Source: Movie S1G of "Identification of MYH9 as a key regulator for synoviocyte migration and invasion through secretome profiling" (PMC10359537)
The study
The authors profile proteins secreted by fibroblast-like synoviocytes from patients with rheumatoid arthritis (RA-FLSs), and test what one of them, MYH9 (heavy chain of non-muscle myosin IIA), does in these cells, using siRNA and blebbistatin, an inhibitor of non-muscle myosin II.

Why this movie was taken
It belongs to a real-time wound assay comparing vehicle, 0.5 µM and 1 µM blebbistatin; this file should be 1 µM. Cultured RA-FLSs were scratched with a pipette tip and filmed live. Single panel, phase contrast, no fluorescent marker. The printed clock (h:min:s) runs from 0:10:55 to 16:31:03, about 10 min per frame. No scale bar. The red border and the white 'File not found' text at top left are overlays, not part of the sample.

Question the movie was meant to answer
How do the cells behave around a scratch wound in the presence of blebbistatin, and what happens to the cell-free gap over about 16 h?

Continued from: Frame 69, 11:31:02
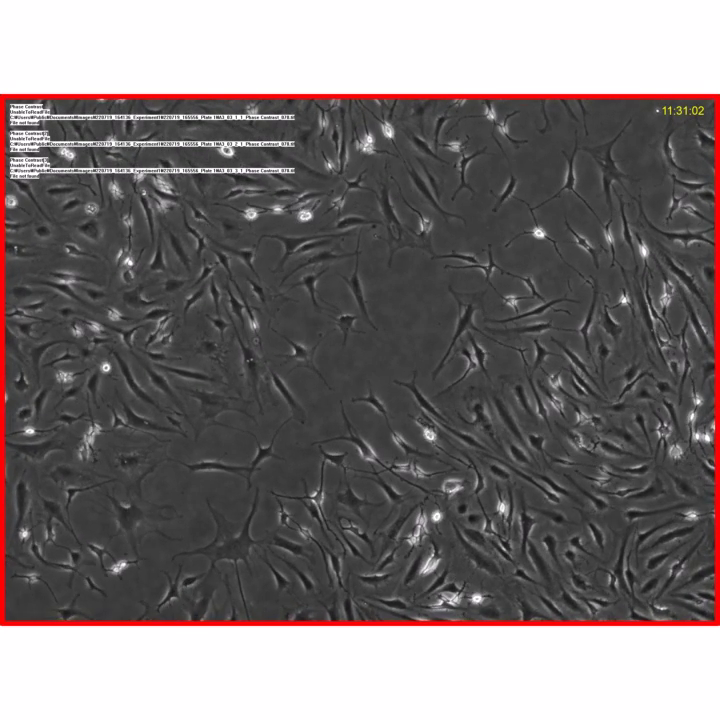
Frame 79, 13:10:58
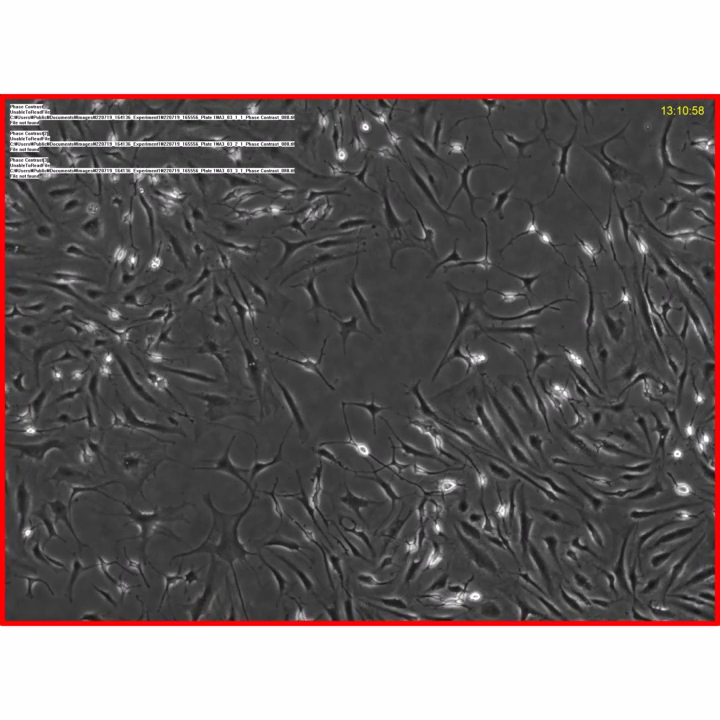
Division is still conspicuous in these synoviocytes, and it keeps adding cells around and within the gap while the edges close in. The star in the upper gap that I suspected of mitosis has become two bright bodies by 12:40, lying between long processes that stayed extended. In other adherent cells, such attachments help orient the spindle and guide re-spreading (PMC7614879), so they may do so here.

A branched right-margin cell rounded by 12:40 and was two-lobed by 13:10. Another, in the lower part of that margin, went from round at 11:51 to two-lobed at 12:40 and flat by 13:10. Furrowing and re-spreading therefore still work, as partial inhibition would allow. One deep right cell has stayed round since about 12:21 without splitting, so delayed mitosis or detachment is possible.

Non-dividing cells advance slowly while exchanging shapes: a left-margin spindle has become a star, its body creeping forward by a fraction of its length. A central patch remains open, but nearly four fifths of the original width is now covered. Migration and division both contribute, and their shares cannot be separated by eye.

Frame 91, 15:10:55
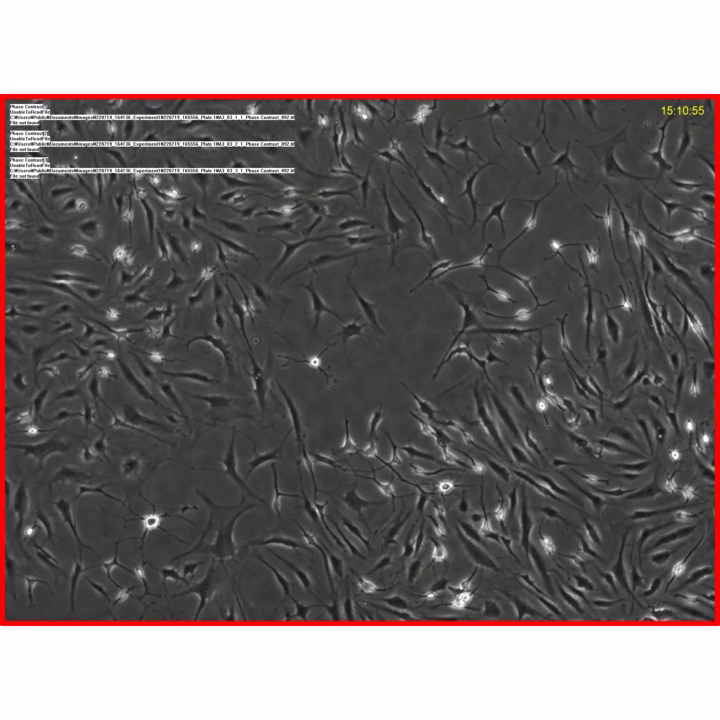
Two of the synoviocytes nearest open substrate have rounded up, which puts their exploration on hold. The star that settled early off the left-hand margin, now three-armed, pulled its body up between about 13:10 and 13:41 while its arms stayed attached. It is still round at 15:10, longer than most cells took to divide. That could be delayed mitosis or non-mitotic retraction. Furrow failure alone fits less well, because such cells normally re-spread as one binucleate cell. A broad star in the sparse area on the lower left also rounded, from about 14:11 to 14:51, with its outcome unknown.

Elsewhere cleavage proceeds: a round cell in the lower gap was two-lobed at 14:11 and then re-spread as branched cells, and a deep right-hand cell split by 13:31 and flattened by 13:51. The upper-gap pair has moved apart, supporting separation. Another round cell near the lower right margin has not split in two hours, so arrest or death is possible there. The central gap remains open and has hardly narrowed in these two hours, with edge bodies barely displaced.

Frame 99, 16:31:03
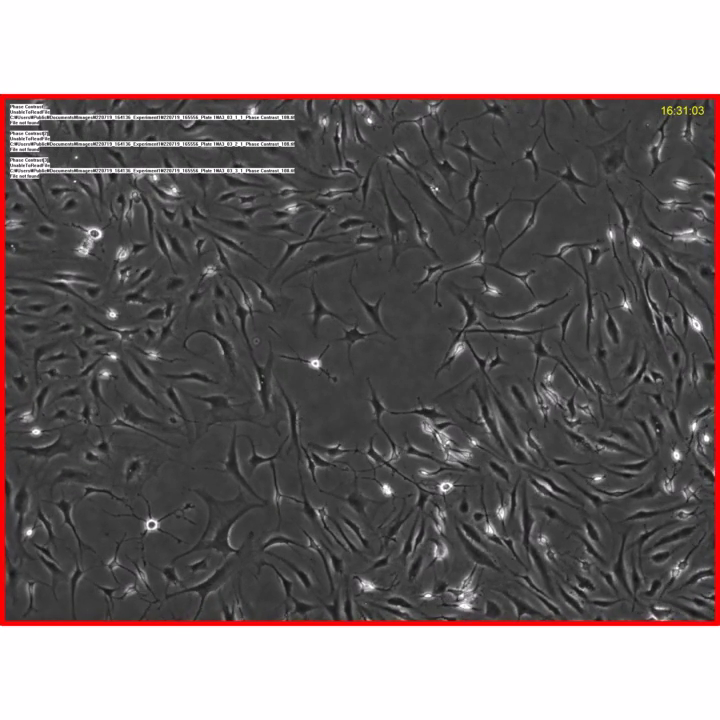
The synoviocytes end the movie still dividing and remodelling, with a smaller central gap still open. The three-armed cell in the gap has now been round for over 2.5 h, and the lower-left star for about 1.7 h, both on attached processes. Neither has split, so mitotic delay and non-mitotic retraction remain equally likely. The unsplit round cell at the lower right margin also persists, strengthening arrest or death there.

Other cells still recover or divide. One in the right-margin sheet was round at 15:20 and had flattened into a long spindle by 15:50, with no clear cleavage; another, farther back, was round at 15:20, became two-lobed at about 15:30 and then flattened. A cell deep on the left rounded by about 16:20, perhaps for mitosis.

At the lower edge, a cell has become a star with an arm into the gap, while the left-margin stars mostly exchange arms. Over 16 h, single cells often stalled, but the population carried bodies in from both sides and covered roughly 80% of the original gap width. The edges travelled about as far as in the vehicle well, whose narrower gap has almost filled. At this presumed low dose, this field therefore shows no clear loss of migration or cleavage that could be put down to blebbistatin.

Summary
Rheumatoid synoviocytes crawl by pushing out actin-rich processes, gripping the substrate and pulling the body forward, and myosin II helps set polarity and retract the rear. At 0:10:55, flat, aligned spindles bordered a nearly bare scratch. By 2:50:56, many interior cells had collapsed into compact, phase-bright bodies on thin processes, while margin cells were flattening into branched shapes. Re-spreading then moved inward, and by 6:41:03 many interior cells were elongated again. Round cells became two-lobed and re-spread from about 2:20 to the end, so cleavage probably worked in many. Edge cells often paused to remodel arms, but others carried their bodies inward, and some daughters spread farther in along the mother's process. Covered gap width, counting arms, reached roughly 40% at 4:01, 57% at 7:21, 71% at 11:31 and 81% at 16:31. Two cells in open areas ended rounded, without visible division.

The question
The cells first retracted, then re-spread as branched or spindle-shaped cells, extended long processes, divided and entered the wound, largely as separate cells rather than an advancing sheet. The gap narrowed substantially but did not close. The file taken to be the vehicle well, on the same clock, gives the comparison: its cells collapse, branch, recover and divide in the same way, and its edges cover nearly the same distance up to at least 11:31. Its gap is almost filled at the end, while about a fifth of the width here is not, but this wound began about a quarter wider. The presumed 0.5 µM well advances equally. So this field shows no clear blebbistatin effect on the distance covered. It is one field per condition, counts arms as coverage, and rests on treatments inferred from file order; a small effect could be missed.

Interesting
First, the early collapse is reversible, recovers first at the margins and occurs in all three wells of this assay, vehicle included. It is absent from the first two hours of two siRNA movies of other scratched cultures, so scratching alone is unlikely to cause it. Handling, medium or temperature is likelier. I am confident that it is not specific to the drug, but not of its trigger. Unscratched wells, logged temperature and pH, and phospho-myosin light chain staining could identify it.

Second, many cells divide at a dose near the published half-inhibitory range of 0.5–5 µM for non-muscle myosin II (PMC4886532), which suggests that furrowing keeps enough myosin. Divisions continue through most of the movie and also occur in vehicle; a true wave is not established. A FUCCI reporter, with division counts against distance from the wound, would test it; blocking division would show how much proliferation fills the gap.

Third, the three-armed cell in the gap and a lower-left star stayed round for over 2.5 h and about 1.7 h, still on attached processes. Mitotic delay, stress or non-mitotic retraction is possible; I am unsure which. Long-lasting bright cells exist in the other wells too, so a drug cause cannot be assumed. Live DNA and tubulin labels, a viability dye and longer filming would tell.

